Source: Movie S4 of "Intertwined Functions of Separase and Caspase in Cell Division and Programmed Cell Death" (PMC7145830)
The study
The authors use C. elegans mutants to ask whether two related cysteine proteases, the separase SEP-1 (known for sister chromatid separation and eggshell formation) and the caspase CED-3 (known for programmed cell death), have overlapping roles.

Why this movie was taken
It is one of a set of live recordings of early embryos inside the mother. The worm is a gravid adult sep-1(e2406); ced-3(n717) double mutant; e2406 is a temperature-sensitive allele. It carries ruIs32, a pie-1-driven GFP-histone H2B fusion, so green marks chromatin in the germline and early embryos. The worm was immobilised with levamisole in meiosis medium on an agarose pad, with the stage held at 18.2 ± 0.2 °C. Widefield fluorescence, 20X objective, single panel; methods state one image per minute, taken through several focal planes. The file has 105 frames; no clock or scale bar is visible in the first and last frames.

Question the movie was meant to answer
How do the chromosomes and the embryos inside this double mutant look and change over time at this temperature?

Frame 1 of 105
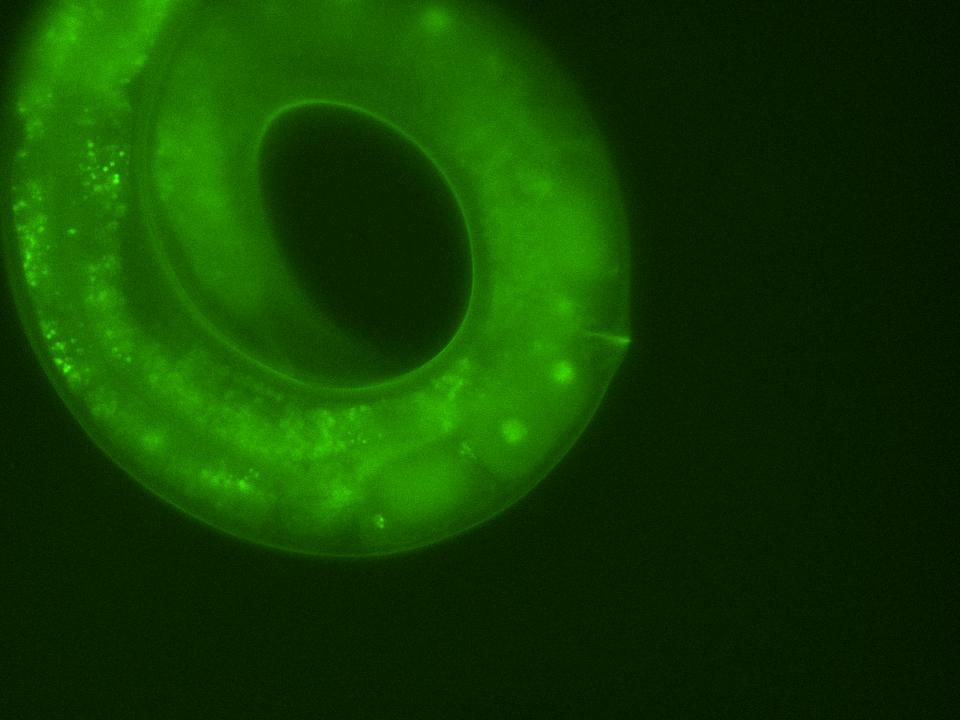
The system is the uterus and germline of a living hermaphrodite. Oocytes arrested in diakinesis mature, pass through the spermatheca for fertilisation, complete two meiotic divisions, build an eggshell and begin cleaving. Normally, separase SEP-1 cuts cohesin so chromosomes can part, and promotes the cortical granule exocytosis that builds the eggshell. CED-3 executes apoptosis, and n717 removes much of that activity. The experiment asks whether losing CED-3 worsens a partially failing separase at about 18 °C, for instance through failed segregation, failed cytokinesis or fragile embryos.

GFP-H2B reports chromatin. Near what is probably the vulva, marked by a bright cleft in the body wall, two round, compact chromatin masses sit a short distance apart; they could be the nuclei of a two-cell embryo or two nuclei sharing one cytoplasm, since no membrane is labelled. Deeper in the uterus or proximal gonad, a smooth, hazy cell lies beside small clusters of chromatin dots, consistent with condensed oocyte or meiotic chromosomes. The diffuse haze probably includes unincorporated histone plus out-of-focus light. The many fine granules along the body are most likely autofluorescent gut granules, not chromosomes. A single frame cannot yet show whether divisions are succeeding.

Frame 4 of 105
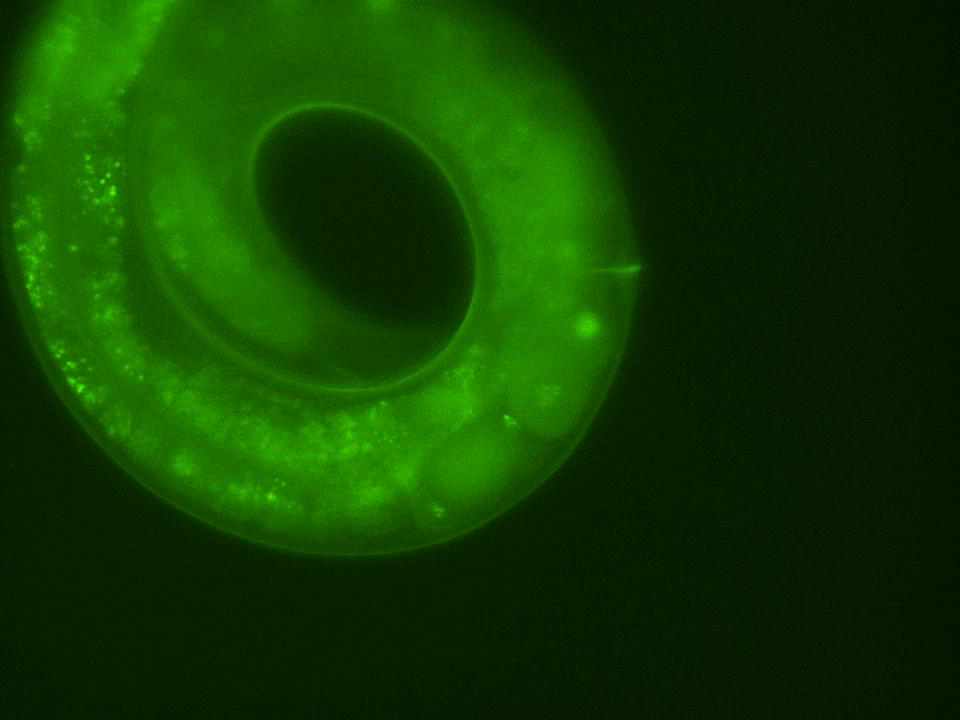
One nucleus of the embryo beside the vulva is entering mitosis ahead of its partner. Over about three minutes the nucleus farther from the vulva goes from a smooth, bright disc to a mottled one, then to a dim cluster of small clumps. Its chromosomes are probably condensing while its envelope becomes permeable, letting unincorporated GFP-H2B escape into the cytoplasm. Focus drift may add to the dimming, but would not easily explain the mottling. The other nucleus stays round and bright.

Such a lag is expected of a two-cell embryo, where AB normally divides a few minutes before P1. This favours two separate cells over a shared cytoplasm, which usually synchronises nuclei, and suggests the first nucleus is AB. Between this embryo and the hazy cell, a small chromatin cluster now looks like a compact bright bar, either a polar body or meiotic chromosomes turning edge-on. The dots at the hazy cell's far end persist, possibly maternal meiotic chromosomes. No anaphase is visible yet, so separase function remains untested here.

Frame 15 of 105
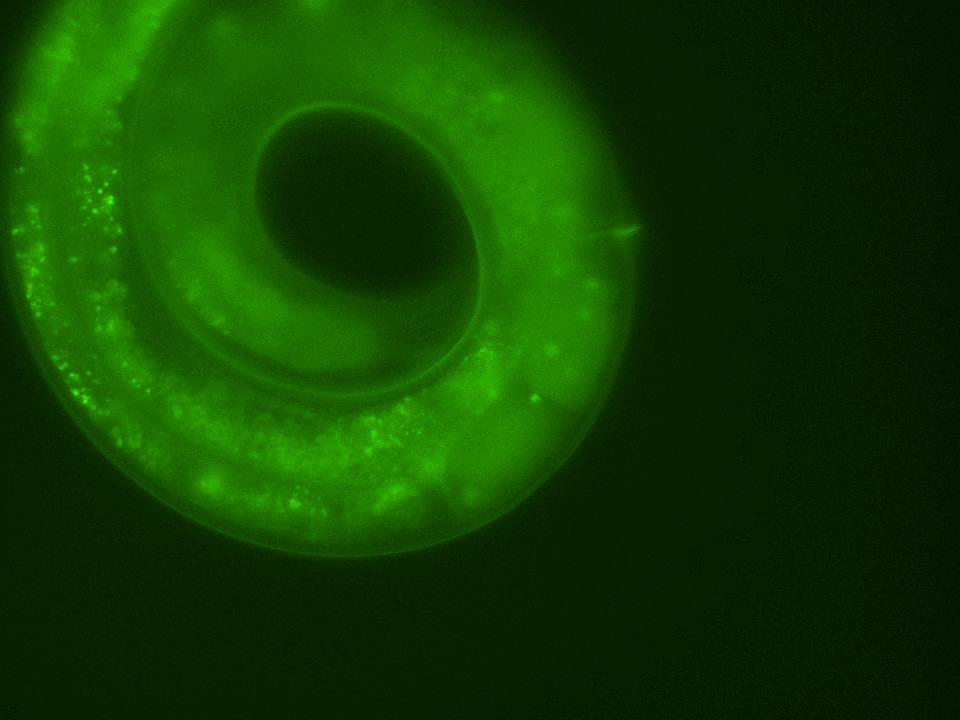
The embryo beside the vulva carries out its second mitotic round, and both blastomeres part their chromatids. AB chromatin tightens to one compact focus by frame 7 and is two foci at frame 8. P1, nearest the vulva, stays round and bright through frame 6, collapses at frame 7 as its envelope opens and free GFP-H2B disperses, forms a short bar by frames 9–10 and splits into two foci at frame 11. P1 thus follows AB by about three minutes. All four daughter masses are separate by frames 12–15, the AB daughter nearer the polar bodies being softer, probably because it lies deeper. Separase therefore releases enough cohesion in both cells, although a lagging chromosome would be hard to resolve and cytokinesis is unlabelled.

In the younger, hazy cell, the maternal chromatin is a cluster of two or three close dots at frames 4–6 and one soft spot by frames 9–15. The spot does not move inward or brighten as a growing pronucleus would, so it is probably still meiotic chromosomes, now out of focus. The chromatin between the embryos resolves into two dots at frames 7–9 and stays compact while both nuclei cycle, favouring polar bodies at the older embryo's AB end.

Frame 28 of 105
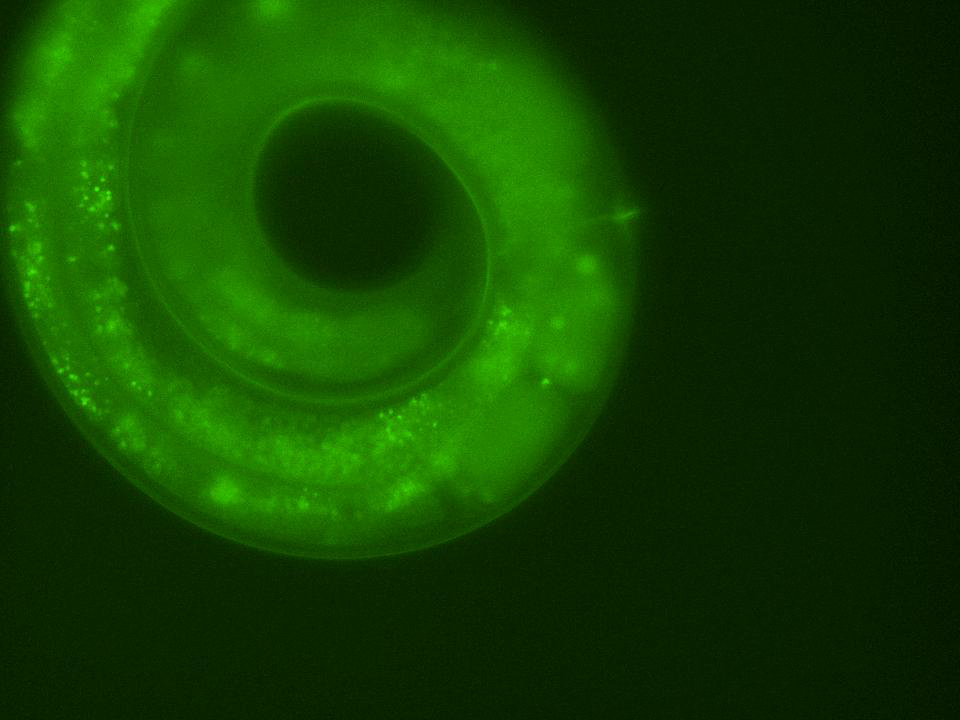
The embryo beside the vulva has rebuilt interphase nuclei after its second mitotic round, and both AB daughters are already entering the next one. The small foci seen at frame 15 swell and brighten by frames 20–24, consistent with envelope reassembly and reimport of GFP-H2B. Four nuclei can be followed: one beside the polar bodies and one deeper toward the gut, probably the AB daughters; one nearest the vulva, probably P2; and a soft fourth between them on the outer side, probably EMS lying out of focus. Both second-round divisions therefore yielded nuclei that can reform.

The two AB-side nuclei lose their round outline together at frames 26–27, leaving small condensed foci by frame 28. The P2 nucleus in the same view stays round and bright, so focus drift alone would not explain the loss. AB sisters cycling together ahead of the P1 lineage suggests that lineage-specific timing is intact.

In the younger cell, the maternal chromatin is faint for much of this interval, mainly from focus. A second, smaller dot appears just beyond it around frames 19–21 and again at 28, probably the first polar body, but no pronucleus is clear.

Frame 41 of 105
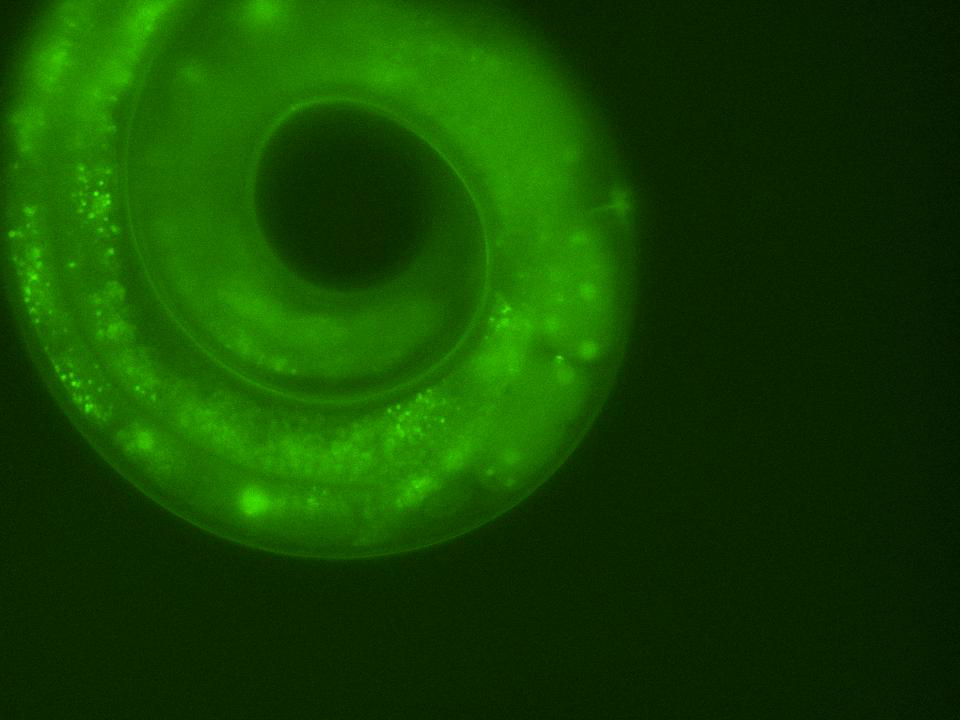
The younger embryo completes its second meiotic division and forms pronuclei. Its maternal chromatin is one soft spot with a single polar-body dot outside it at frames 29–31. The spot splits into two close dots at frame 32, and these draw apart through frame 35, as expected of anaphase II. The outer dot stays compact and joins the first as a second polar body, while the inner one swells into a soft nucleus from frame 36. A second nucleus grows from about frame 38 at the opposite end, next to the older embryo, presumably the sperm pronucleus. Separase therefore retains enough activity here for sister chromatids to part in meiosis II. Two extruded polar bodies also hint that the early eggshell formed, because in other C. elegans embryos extrusion fails without its chitin layer (PMC1635065).

In the older embryo, the AB daughters' condensed foci of frames 29–31 give way to several new round nuclei by frames 37–41, including a bright one beside the polar bodies, so these cells have probably divided and re-entered interphase. The P2 nucleus stays round through frame 37, then dims and condenses to a compact focus by frame 40. It broadens at 41, perhaps beginning to separate, well behind the AB side.

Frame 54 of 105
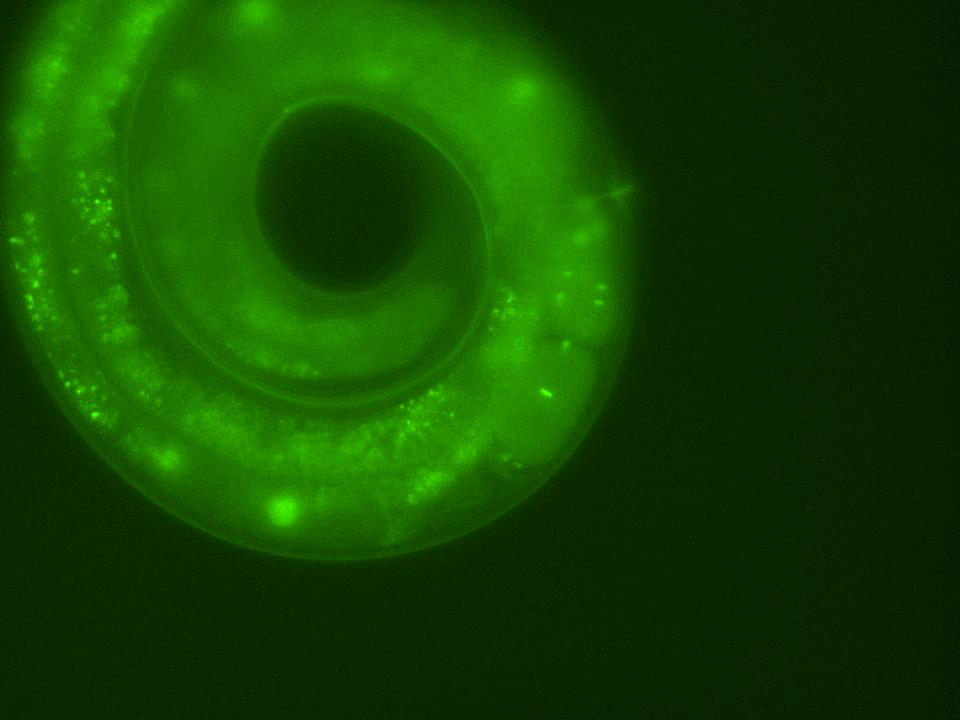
The younger embryo enters its first mitosis. Both pronuclei enlarge through frame 45. The one beside the polar bodies, presumably maternal, leaves that end slowly, then rapidly reaches its partner near the older embryo by frame 47. Other C. elegans zygotes show this microtubule- and dynein-driven meeting toward the posterior. The joined pair centres by frame 50. By frame 52 its envelopes have probably broken down, leaving condensed chromosomes in cytoplasmic haze, and by frames 53–54 these align as a compact plate roughly across the embryo's long axis. Capture and congression therefore look intact, but separase has yet to act in this mitosis.

A third embryo lies beyond the vulva, probably from the other gonad arm. Two soft nuclei grow at its opposite ends from about frame 42 and lie together by frame 50, so it too appears to be a zygote bringing its pronuclei together.

In the older embryo, round nuclei near the polar bodies lose their outlines at frames 50–51 and condense. One near the outer edge becomes a bar by frame 51 and two short, parallel bars at frame 54, a clear anaphase in which sisters part without a visible bridge.

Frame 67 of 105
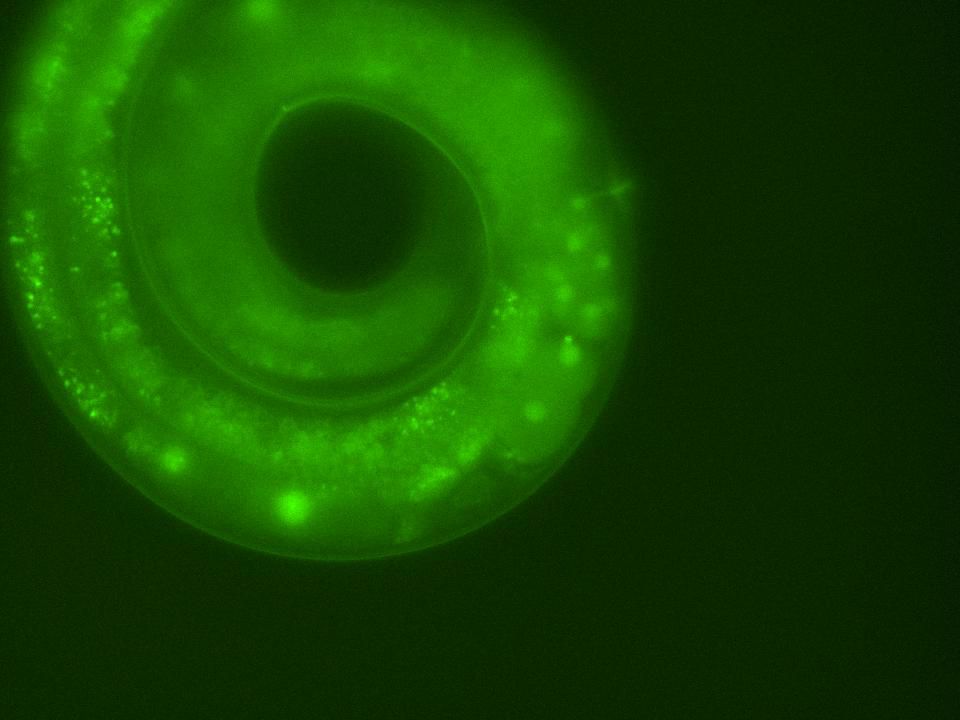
The younger embryo completes its first chromosome segregation and begins to cleave, so separase retains enough activity here to part the sister chromatids. The metaphase plate seen at frame 54 splits by frame 56 into two parallel bars, which move apart along the embryo's long axis by frame 58 with no visible bridge, although fine threads could be missed. Two soft spots at frame 61 enlarge into round nuclei by frames 65–67, consistent with decondensation and reimport of GFP-H2B. The cytoplasmic haze, smooth-sided at frame 57, becomes notched between the two chromatin masses by frames 59–61. The notch persists as two unequal rounded lobes by 65–67, the smaller beside the older embryo holding the presumed P1 nucleus. This is what an ingressing furrow would produce, so an asymmetric first cytokinesis probably succeeded, although no membrane is labelled.

In the older embryo, the anaphase bars draw apart, and by frame 67 several separate round nuclei occupy this region, suggesting return to interphase. The third embryo, beyond the vulva, also passes through its first mitosis: its joined nucleus breaks down around frames 55–56, chromatin is compact at 58, and two soft nuclei appear by 66. No obvious mitotic block appears in these embryos at about 18 °C.

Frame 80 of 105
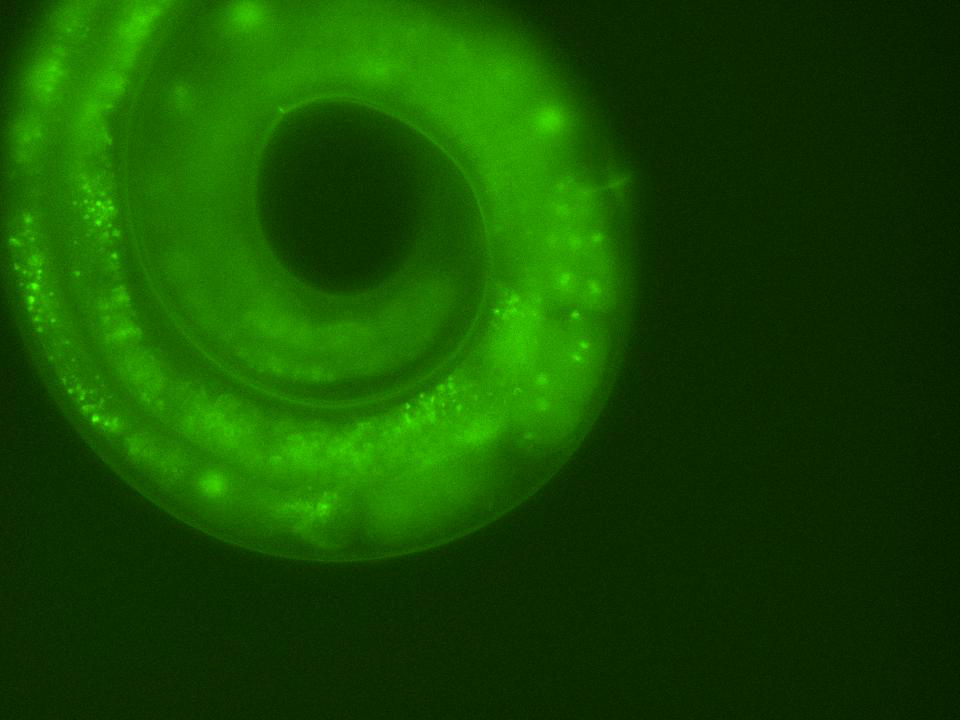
The gonad has matured and ovulated its next oocyte. Upstream of the younger embryo, the leading oocyte's large nucleus holds until frame 69, dims at 71 and is a diffuse smear by 73, as expected when the germinal vesicle breaks down and releases free GFP-H2B. Between frames 78 and 80 its hazy cytoplasm abruptly occupies the granular site that is probably the spermatheca, while the next oocyte's nucleus advances behind it. In other worms, sperm signals trigger this maturation, and sheath contractions pull the spermatheca over the oocyte. Fertilisation and meiosis are not yet visible.

The younger embryo enters its second mitotic round asynchronously. AB's nucleus breaks up by frame 73 while P1's remains round; AB chromatin is compact at 76 and two foci at 78, and P1's forms a close pair at 80. This lag supports two separate cells and sufficient separase activity in both. The older embryo's nuclei become smaller and more numerous, consistent with continued cleavage.

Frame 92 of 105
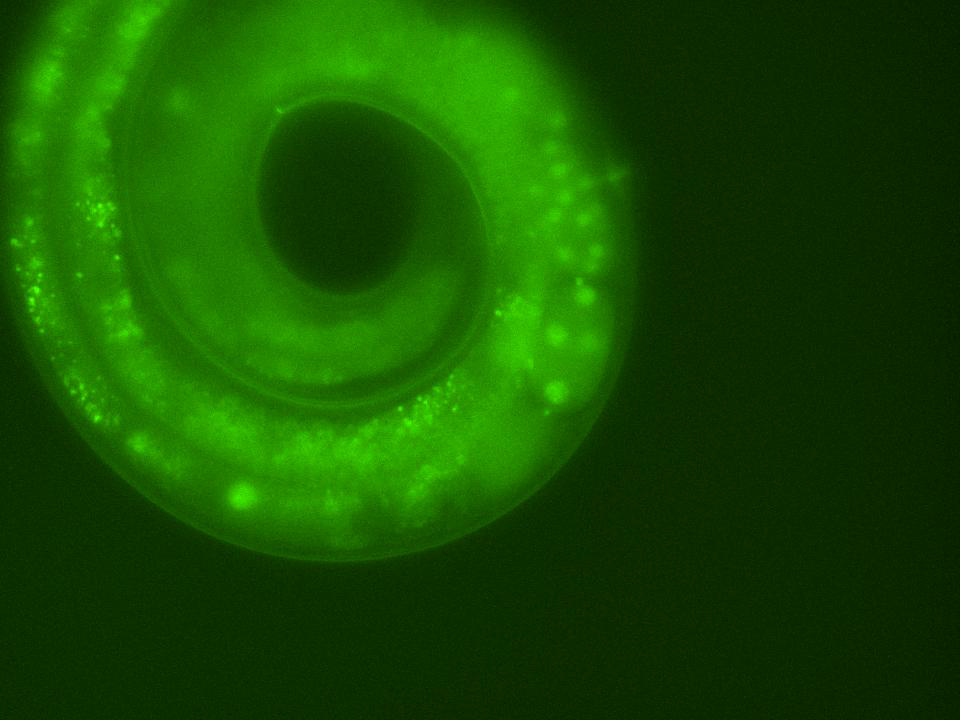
The newly ovulated cell passes into the uterus, so this animal can still ovulate and move embryos along. Its haze fills the probable spermatheca through frame 85. By frame 86 it lies against the younger embryo, with granular material, probably the emptied spermatheca, now behind it. A residence of about six or seven minutes is close to the roughly five minutes recorded in a wild-type ovulation (PMC7340503). A faint dot lies at the cell's trailing end from about frame 88, possibly its meiotic chromosomes, but fertilisation is not resolved. The newcomer probably pushes the younger embryo and its polar bodies slightly toward the older one.

In the younger embryo, the AB and P1 daughter foci swell into round nuclei by frames 88–92, three clear and a fourth softer, as expected for four cells in interphase. Both second-round divisions therefore yielded nuclei that can reform and reimport GFP-H2B.

The older embryo shows several condensed bars around frame 82, then roughly ten small round nuclei by 92, consistent with continued cleavage, though focus may reveal some. In the third embryo, beyond the vulva, the large nucleus dims by frame 82. Two foci at 86–88 become separate nuclei by 92, as expected of another division without segregation arrest.

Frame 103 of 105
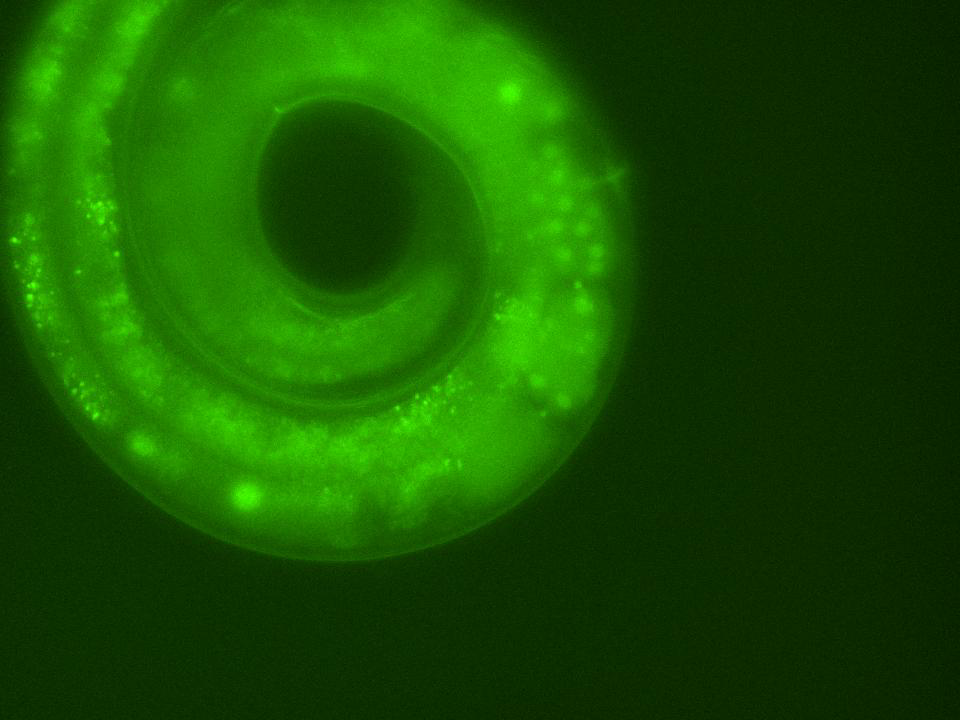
The newly ovulated cell parts its chromosomes in what is almost certainly anaphase I. Its chromatin is a bright compact dot at the end nearest the spermatheca from frame 93, then two equal dots at frame 99 that move slightly farther apart by 102. This comes about 20 minutes after entry into the spermatheca. In other worms, separase acts at this step both on chromosomes and on cortical granules that build the eggshell (PMC10760073). Only the first role is visible here.

The younger embryo goes through its third mitotic round in lineage order. The nucleus beside its polar bodies breaks up at frame 93, is compact at 94–96 and has split by 97. The other AB-side nucleus condenses at 94–96 and parts at 98. The softer middle nucleus, probably EMS, stays round through 98, forms a bar at 100–101 and two faint spots at 103. P2, nearest the older embryo, stays round through 102, then shrinks and becomes irregular at 103. AB-first, P2-last timing is normal in other embryos, so cell-cycle control by lineage seems preserved and separase sufficient.

The next oocyte keeps its nucleus. Two nuclei of the third embryo, beyond the vulva, round up and brighten, consistent with interphase.

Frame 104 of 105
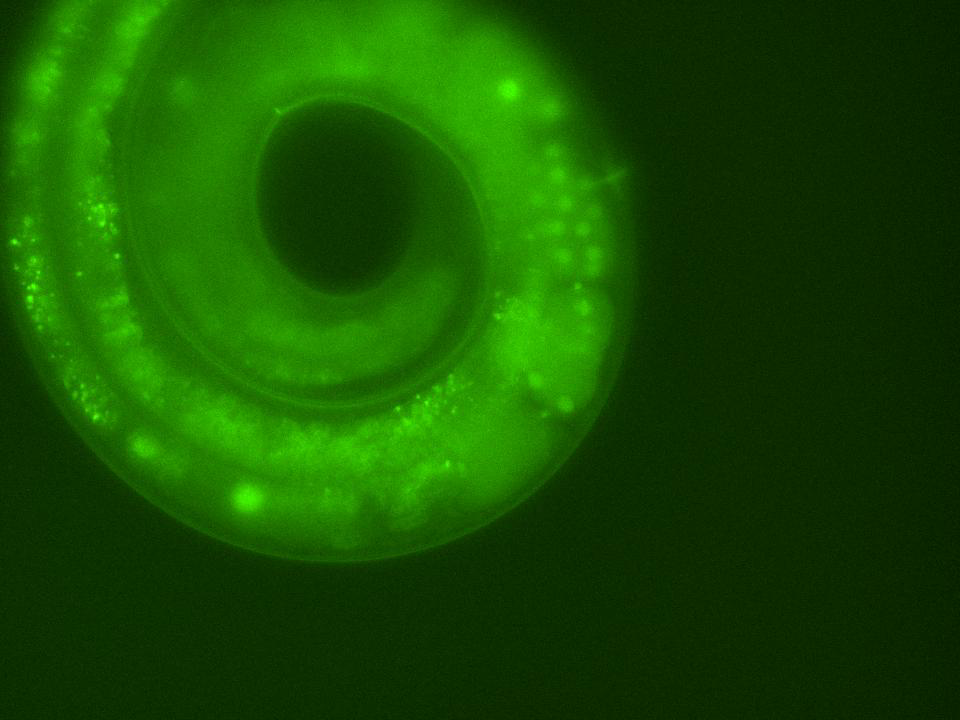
The younger embryo's third mitotic round moves on to its last cell, P2. The chromatin nearest the older embryo, a large round nucleus two minutes ago, is now a smaller, condensed mass, as expected after its envelope opens and before its chromosomes align. The cytoplasm around it bulges as a rounded lobe set off by a notch, consistent with a separate cell.

The two masses beside this embryo's polar bodies, daughters of the AB-side cell that parted its chromatin about seven minutes earlier, are round, bright and well separated with no visible bridge. They are rebuilding nuclei and reimporting GFP-H2B, not still in anaphase. The probable EMS daughters between are faint, one spot and one diffuse band, so their separation is only likely.

Little else changes. The two meiotic dots in the newly ovulated cell remain separate, though one is fainter, probably from focus. The older embryo keeps its many small nuclei, and the next oocyte its round nucleus, so another ovulation is not imminent. Embryos of different ages continue without an obvious chromosome arrest at this temperature.

